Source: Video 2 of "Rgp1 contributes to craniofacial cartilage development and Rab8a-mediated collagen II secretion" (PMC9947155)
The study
The authors make CRISPR zebrafish mutants of rgp1, whose product is known from yeast and cell culture as part of the complex that activates the small GTPase Rab6a, and examine jaw cartilage and protein trafficking in the larvae.

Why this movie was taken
It is one of a wild-type/mutant pair. The file has no descriptive caption; from the order in the text (WT, then rgp1-/-) this should be the rgp1-/- larva, but no label confirms it. Hyosymplectic cartilage cells (chondrocytes) of a live, anaesthetised 3-day-old larva in agarose were filmed by Airyscan confocal microscopy (40x water objective). Green: caax-eGFP, chondrocyte membranes. Magenta: mCherry fused to wild-type zebrafish Rab6a, marking Rab6a compartments; expression is mosaic, so not all cells carry it. Single panel, 300 frames; frame interval stated as 300 ms, with 300 ms delay between acquisitions (true spacing unclear); playback is sped up. No clock or scale bar visible.

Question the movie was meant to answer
How do Rab6a-labelled compartments behave over time inside these chondrocytes?

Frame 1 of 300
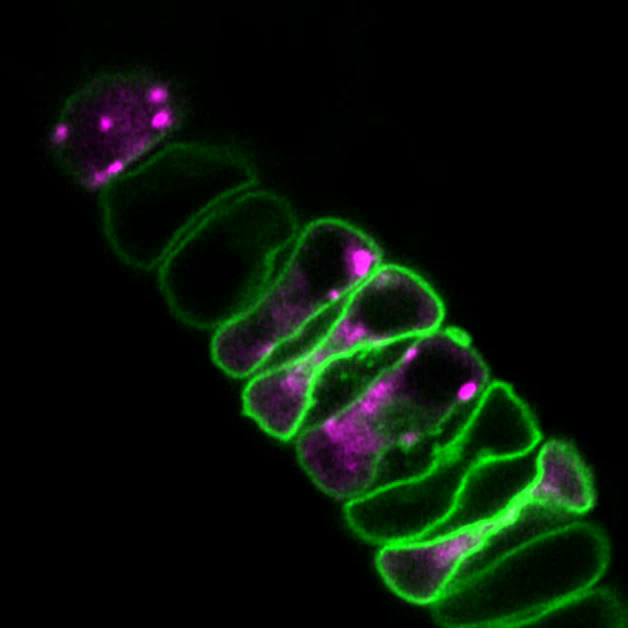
These are chondrocytes of the larval jaw-support cartilage, stacked like coins in a column and outlined by caax-eGFP on their plasma membranes. Cells like these secrete collagen and proteoglycan through the Golgi to build the matrix between them. In other cells, Rab6a cycles between a GDP-bound, cytosolic form and a GTP-bound form that sits on Golgi membranes and departing carriers, where it recruits motors and tethers. Rgp1, with its partner Ric1, promotes the GTP-bound state. The movie asks whether Rab6a compartments form, move and exchange material in these cells, probably without Rgp1, although no label confirms the genotype.

Five cells clearly carry mCherry-Rab6a, as expected of mosaic expression. Rab6a takes three forms: a cytoplasmic haze, irregular patches near mid-cell that are probably Golgi-related, and a few compact, very bright bodies, several of them against the cell edge. The haze could be inactive cytosolic Rab6a or vesicles too small to resolve, and the bright bodies could be enlarged carriers, Golgi fragments, degradative compartments or overexpression aggregates. The large dark spaces that exclude Rab6a may be nuclei or vacuoles. One still image cannot show mobility, so watch whether the bright bodies travel, fuse or stay put.

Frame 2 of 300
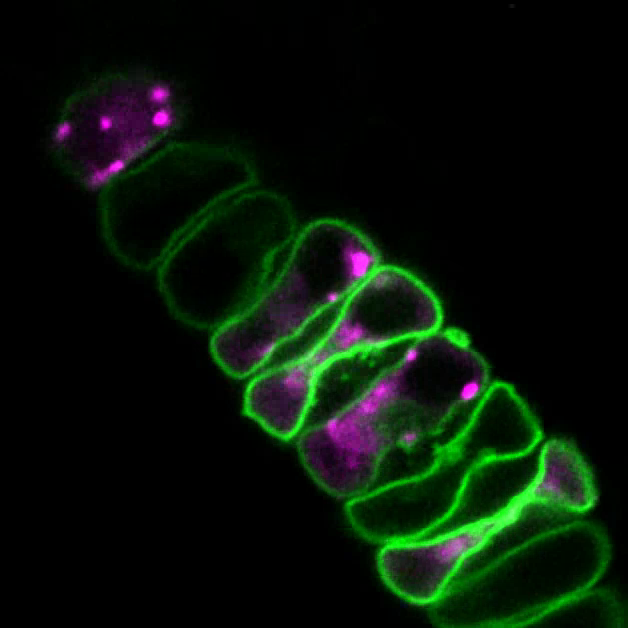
Rab6a stays in the same compartments over this single interval, with no visible fusion, splitting or departure. Every compact bright body is still in its place: the large one at the end of the upper expressing cell, the oval one beside the dark space in the central cell, and the cluster around the rim of the topmost cell. The oval body's shift is about a tenth of its own length. Although the nearby caax-eGFP outline moves even less, a step this small is at the limit of what the frames resolve, so it cannot be called transport. The mid-cell patches and the haze also keep their distribution.

This says little yet about mobility. In HeLa cells, kinesins carry Rab6 vesicles along microtubules at roughly 1.2 to 1.7 micrometres per second (PMC7710357), so in one interval even an active carrier would shift by no more than about a micrometre. Persistence so far therefore cannot separate tethered Golgi-related membrane or aggregates from carriers that are briefly paused.

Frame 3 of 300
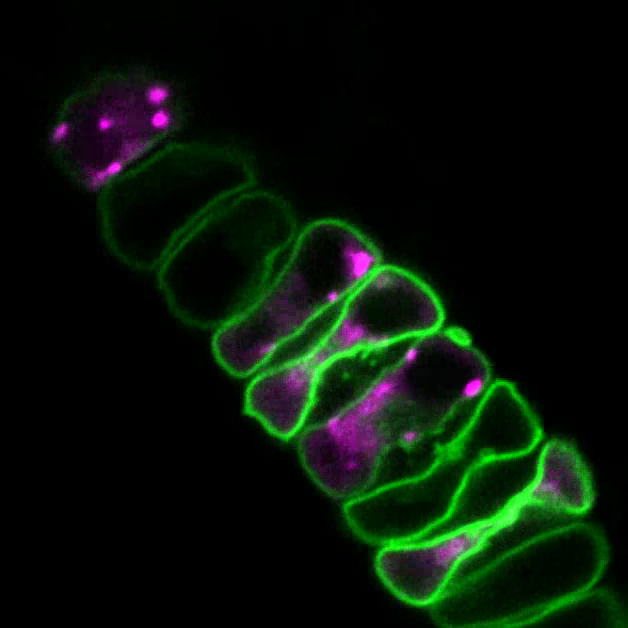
Rab6a compartments stay in place over this interval, with no clear fusion, fission or departure. In the topmost cell, all the bright bodies shift together by about the same small amount, as do the membranes of the cell beside it, so the tissue or the scan moved rather than the cargo. The oval body beside the dark space in the central cell edges slightly along the cell margin, perhaps a little more than the neighbouring membranes. It is the one candidate for independent movement, but the step is too small to call transport.

The diffuse pools look less fixed. The lumpy band in the middle of the central cell looks smoother, and a faint patch is clearer near the neck of the lowest expressing cell. Small Rab6a vesicles or tubules rearranging could do this, but so could noise or slight focus drift. If these changes continue while the bright bodies stay put, the bodies would probably be a less dynamic Rab6a pool.

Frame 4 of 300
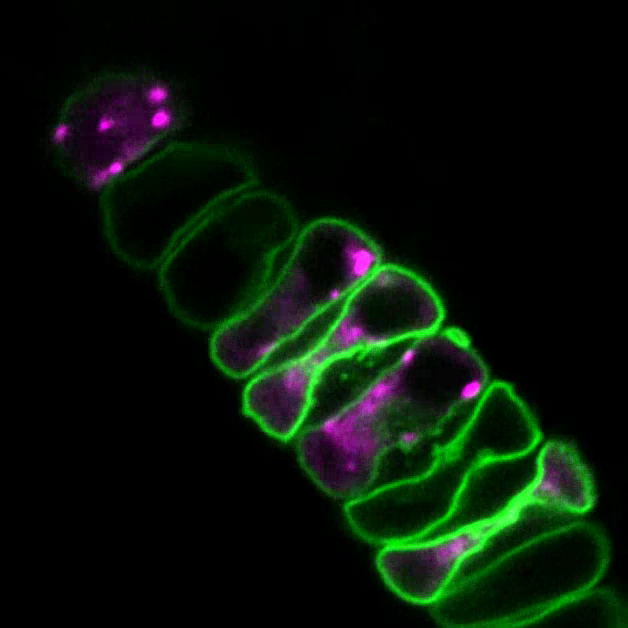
Rab6a stays in the same bodies and patches over this interval, with no visible fusion, splitting or departure. In the central cell, the oval body, the punctum at the other edge of the dark space and nearby caax-eGFP outlines all swing back the same way after the previous frame's shift, so most of this movement belongs to the cell or the scan. The caax-eGFP outlines have returned almost to where they began, but the oval body remains displaced outward along the margin by about a fifth of its own length. It therefore stays a candidate for slight independent movement, by constrained jiggling or a short pull along a microtubule.

The small punctum on the lower margin of the upper expressing cell edges toward the large bright body, but this only brings it back to its position in the first frame. That gives no net movement and fits a carrier held at the cortex.

The faint patch near the neck of the lowest expressing cell has dimmed again, so its earlier clarity was probably noise or focus. So far these frames give no firm evidence of Rab6a exchange between compartments.

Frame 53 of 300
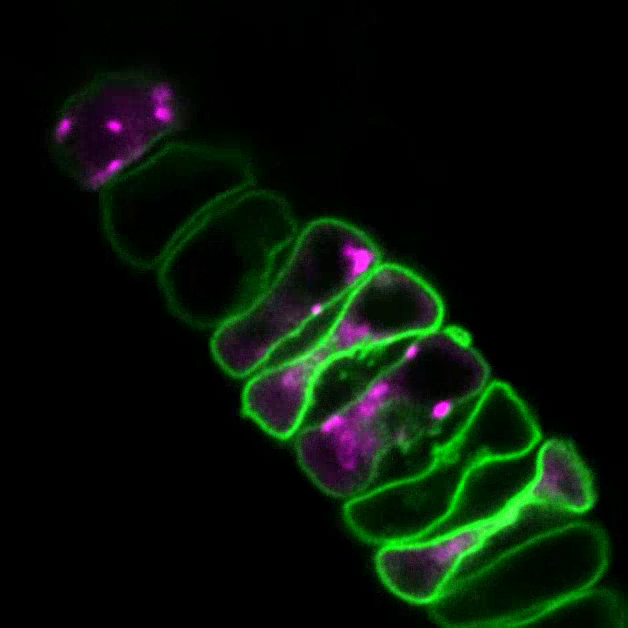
Rab6a compartments move within these chondrocytes in short, quick runs separated by rests. In the central cell, the compact oval body stayed near its outer position until about frame 15, then ran as one piece along the cell margin, around the dark space and toward mid-cell, covering about a sixth of the cell's length in roughly eight frames. From about frame 24 it has rested, while the caax-eGFP outlines barely changed throughout. My suggestion that the bright bodies were a less dynamic pool was therefore wrong. Eight frames is about 2.4 or 4.8 seconds, and if the cell is 15 to 20 micrometres long, which is a guess, the run falls near the speeds of motor-driven Rab6 vesicles in HeLa cells (PMC7710357). A brief motor pull followed by tethering fits better than steady drift, although an aggregate can also be carried.

In the upper expressing cell, the margin punctum jumped away from the large body within about three frames, by about a tenth of the cell's length, and has also rested since. A patch across the cell from it brightened for about ten frames and faded, so Rab6a membrane gathers and disperses there too, or passes through the section. The large body has changed shape, and the central mid-cell pool has sharpened into separate patches with a brighter one at the edge. Golgi-related membrane remodelling or focus drift could do this; no fusion or fission is resolved.

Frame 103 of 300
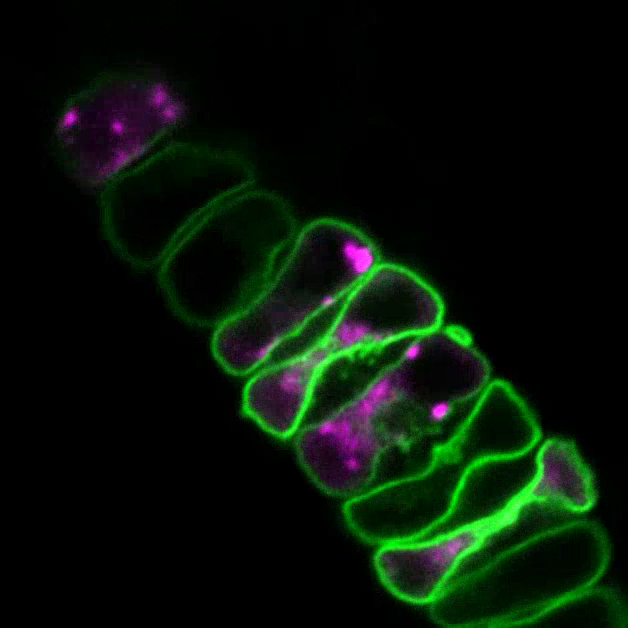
Rab6a compartments in these chondrocytes behave differently even within one cell. In the central cell, the oval body that travelled earlier has now stayed almost exactly where it was, extending its pause to about 80 frames. The punctum across the dark space ends the interval in place too, but only after moving outward along its margin around frames 55 to 65 and drifting back. The two bodies flanking the same space therefore move independently, as expected if each binds motors or tethers on its own, and not if the whole cytoplasm shifted.

The Golgi-like mid-cell pool has meanwhile changed. Its edge patch first brightened, then shrank, and a compact punctum now stands out deeper in the cell. Membrane could have condensed or budded locally, or the punctum could have entered the focal plane; no budding is seen.

In the upper expressing cell, the margin punctum moved part of the way back toward the large body between about frames 54 and 64, then dimmed and parked there without reaching it. It can be followed throughout, so this is genuine back-and-forth motion. Near the far end of that cell, Rab6a has gathered into a smear along the margin. The large body stays put. In the topmost cell, one bright body has shifted slightly along the rim, while the one beside the neighbouring cell was lost only in the last few frames.

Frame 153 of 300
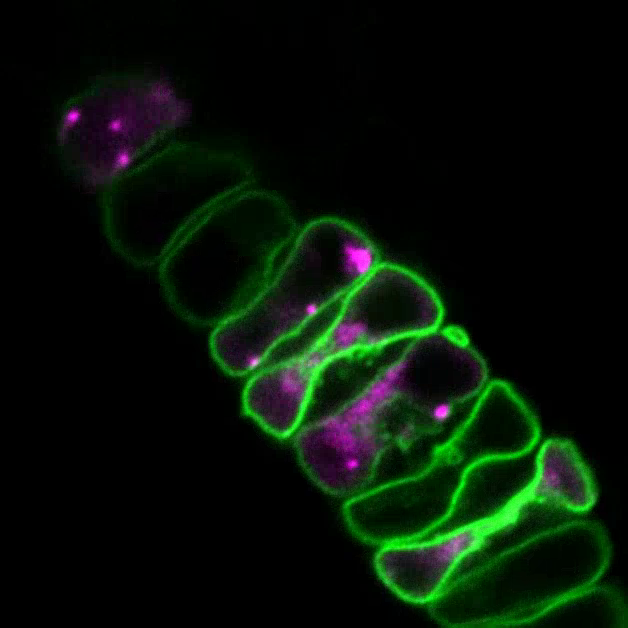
Rab6a is delivered to the mid-cell pool of the central cell. The smaller body across the dark space leaves its place at about frame 105 and travels inward along the cell margin in uneven steps, reaching the tip of the Golgi-like pool by about frame 140 and then becoming indistinguishable from it. Transport toward the Golgi along microtubules, perhaps by dynein, would fit. The body is seen arriving, but whether its membrane fused or only docked among other Rab6a membranes is not resolved. The oval body on the opposite side has not moved, so only one of the pair was carried. The pool has lost its edge patch and looks more even, whereas the deeper punctum has brightened and persists.

In the upper expressing cell, the margin punctum was lost from the plane at about frame 108. A punctum came up at nearly the same place about 20 frames later, sharpening and then moving a little away from the large body. It may be the same compartment returning from another depth, or a new one. At the far end, the smear condensed into a compact punctum.

In the topmost cell, two rim bodies faded while another stood out where Rab6a was diffuse. Bleaching alone cannot explain such opposite changes; local membrane condensation or movement in depth could.

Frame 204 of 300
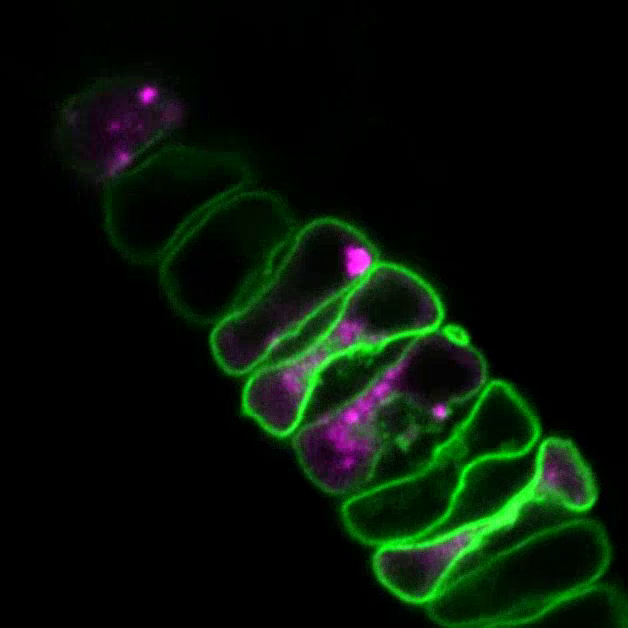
Rab6a membrane appears to join the large body at the end of the upper expressing cell. Just after frame 158 the margin punctum dims at its usual site, leaving a weak trace, and within three frames a small spot lies beside the large body and then touches it. The spot may be the punctum, or part of it, after a fast run. A dimmer lobe next grows on that side of the body, is briefly set apart by a dark gap around frames 176 to 192, and by about frame 201 belongs to one uniform, rounded mass. Docking followed by coalescence is the simplest reading, but overlap in depth or rotation would look similar. A punctum sharpens again at the old margin site, then is lost after frame 190, while the far-end punctum slides inward along the margin and spreads out.

In the central cell, the oval body keeps its position but looks smaller and slightly dimmer. The mid-cell pool is beaded again, with a bright spot near the neck from about frame 160. For a while a separate bead also sits at the tip where the travelling body arrived, so that body may have docked there instead of fusing. The deeper punctum has faded to a weak patch.

In the topmost cell, one rim body fades over about 15 frames while another brightens within two frames on the opposite side. This argues against bleaching; a slight tilt or depth shift of that cell could contribute.

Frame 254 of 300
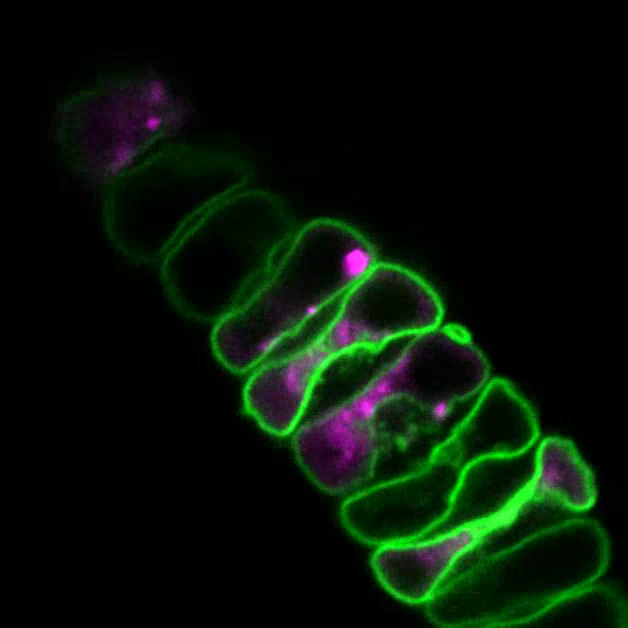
A Rab6a body crosses the topmost cell. It starts near the middle, moves slowly, stretches and brightens around frames 221 to 225, and then settles near the rim beside the adjacent cell, having covered more than a third of the cell's width. While it was stretched, a fainter spot moved ahead of it and away within a few frames, so a small carrier may have split off; this is a candidate fission, because a second compartment passing by would look similar. Two other bright bodies in that cell drop out together within about three frames, near frame 232. Simultaneous loss at different parts of the rim points to a slight change in the cell's depth more than to two separate release events.

In the upper expressing cell, a compact punctum comes back at about frame 210, within a frame or two and at almost the same margin site as the one lost earlier. This fits one tethered compartment that had left the optical section, although a new compartment at a preferred site is possible. The large body is rounder and more compact.

In the central cell, the oval body holds its place but keeps dimming. The deeper punctum has disappeared into a smoother haze, while a bright patch remains near the neck, consistent with slow remodelling of Golgi-related membrane. The neighbouring cell's curved caax-eGFP outline has become clearer, which supports a gradual focal shift.

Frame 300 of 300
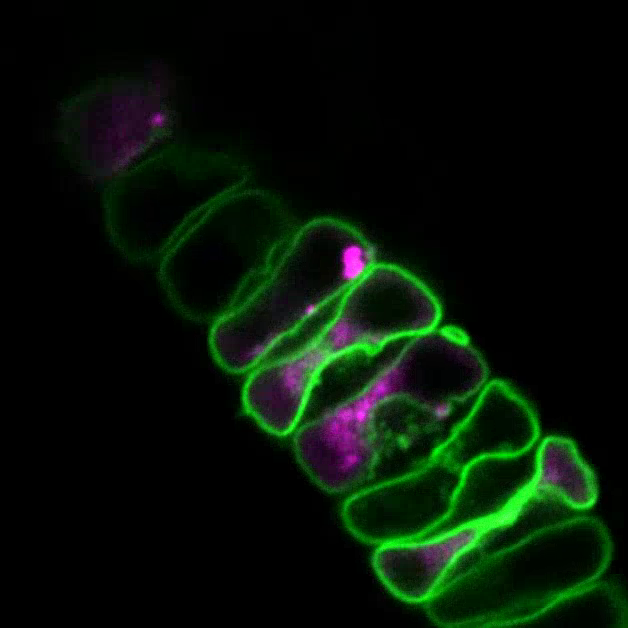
Rab6a ends the movie split between long-lived bodies and a pool that keeps rearranging. In the upper expressing cell, the large end body, round earlier, elongates and by the end has two lobes. It may be two closely apposed bodies that never fully coalesced, or one mass deforming; no separation is seen. The margin punctum has stayed near its earlier place but is dimmer.

In the central cell, the oval body still holds its position, though its peak signal falls by roughly half over this interval. Bleaching is not the main cause, because the mid-cell pool of the same cell does not dim; movement out of the section or loss of Rab6a from the body remain possible. The pool is beaded, with one or two bright spots at the neck against the curved outline of the neighbouring cell, and a small patch is back deeper in the cell. In the topmost cell, the body that travelled to the rim stays there, as if tethered on arrival, and is the only clear one left.

So Rab6a compartments persist, rest for long periods and move in short runs; one joined the mid-cell pool, and docking and splitting have candidates but no proof. If this is the mutant, Rab6a still concentrates in discrete structures and some of them are still transported, but active Rab6a and carried aggregates would look alike, and any effect of Rgp1 loss needs a comparison across several larvae of each genotype.

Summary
In other cells, GTP-bound Rab6a sits on Golgi membranes and carriers, and Rgp1-Ric1 promotes that state; loss of RIC1 in human cells slows exit of a cargo from the Golgi (PMC11030420). These larval chondrocytes secrete cartilage matrix through the Golgi. Throughout the movie (300 frames, about 1.5 or 3 min depending on true spacing), mCherry-Rab6a occupied haze, Golgi-like mid-cell patches and compact bright bodies.

In the central cell, the oval body shifted slightly outward in the first frames, ran toward mid-cell between about frames 16 and 23, then rested to the end while shrinking and dimming. The body across the dark space travelled along its margin from about frame 105 and joined the tip of the mid-cell pool by about 140. In the upper cell, the margin punctum moved in short runs, and the large end body changed from lobed to round and back to lobed. In the topmost cell, a body crossed from the middle to the rim between about frames 207 and 254 and stayed there.

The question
The movie answers it largely for behaviour. Rab6a compartments rest for tens of frames, make directed runs lasting from a few to a few tens of frames, and can move while a neighbour in the same cell stays still. One body reached the Golgi-like pool, one small spot reached the large body (161–163) and one body may have split (221–228), but a single optical section cannot prove fusion or fission. Sudden losses and returns partly reflect depth: the curved outline beside the central cell sharpens while the topmost cell blurs. The uncertain interval and missing scale prevent firm speeds. Genotype is unlabelled. In the paired movie the cells are more regular slabs with compact mid-cell Rab6a and mobile puncta, which fits the presumed order, but one larva of each cannot show the effect of Rgp1 loss.

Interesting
1. A small spot meets the upper cell's large body at frames 161–163, a lobe grows there, and both form one mass by about 201. The body may accept carriers, or compartments may only overlap in depth. The cell's haze falls by about a quarter by frame 204, but the body is saturated, so the two cannot be compared. Moderate confidence in the approach, low in fusion. Test with fast z-stacks, FRAP, and Golgi and lysosome markers.

2. In the topmost cell, one rim body fades over about 15 frames around frame 170, and two others drop together near frame 232. The paired loss favours a depth shift over exocytosis; the first loss is ambiguous. Test with volumetric imaging and a secreted collagen reporter. Nocodazole would show whether the runs need microtubules.

3. Beside the central cell, caax-eGFP marks internal puncta, and a curved outline becomes gradually clearer by frame 300. A neighbouring cell indenting the central cell, brought into focus by drift, is most likely; active bulging is possible. High confidence in the change, low in any active movement. Test with z-stacks and endosome markers in both genotypes.

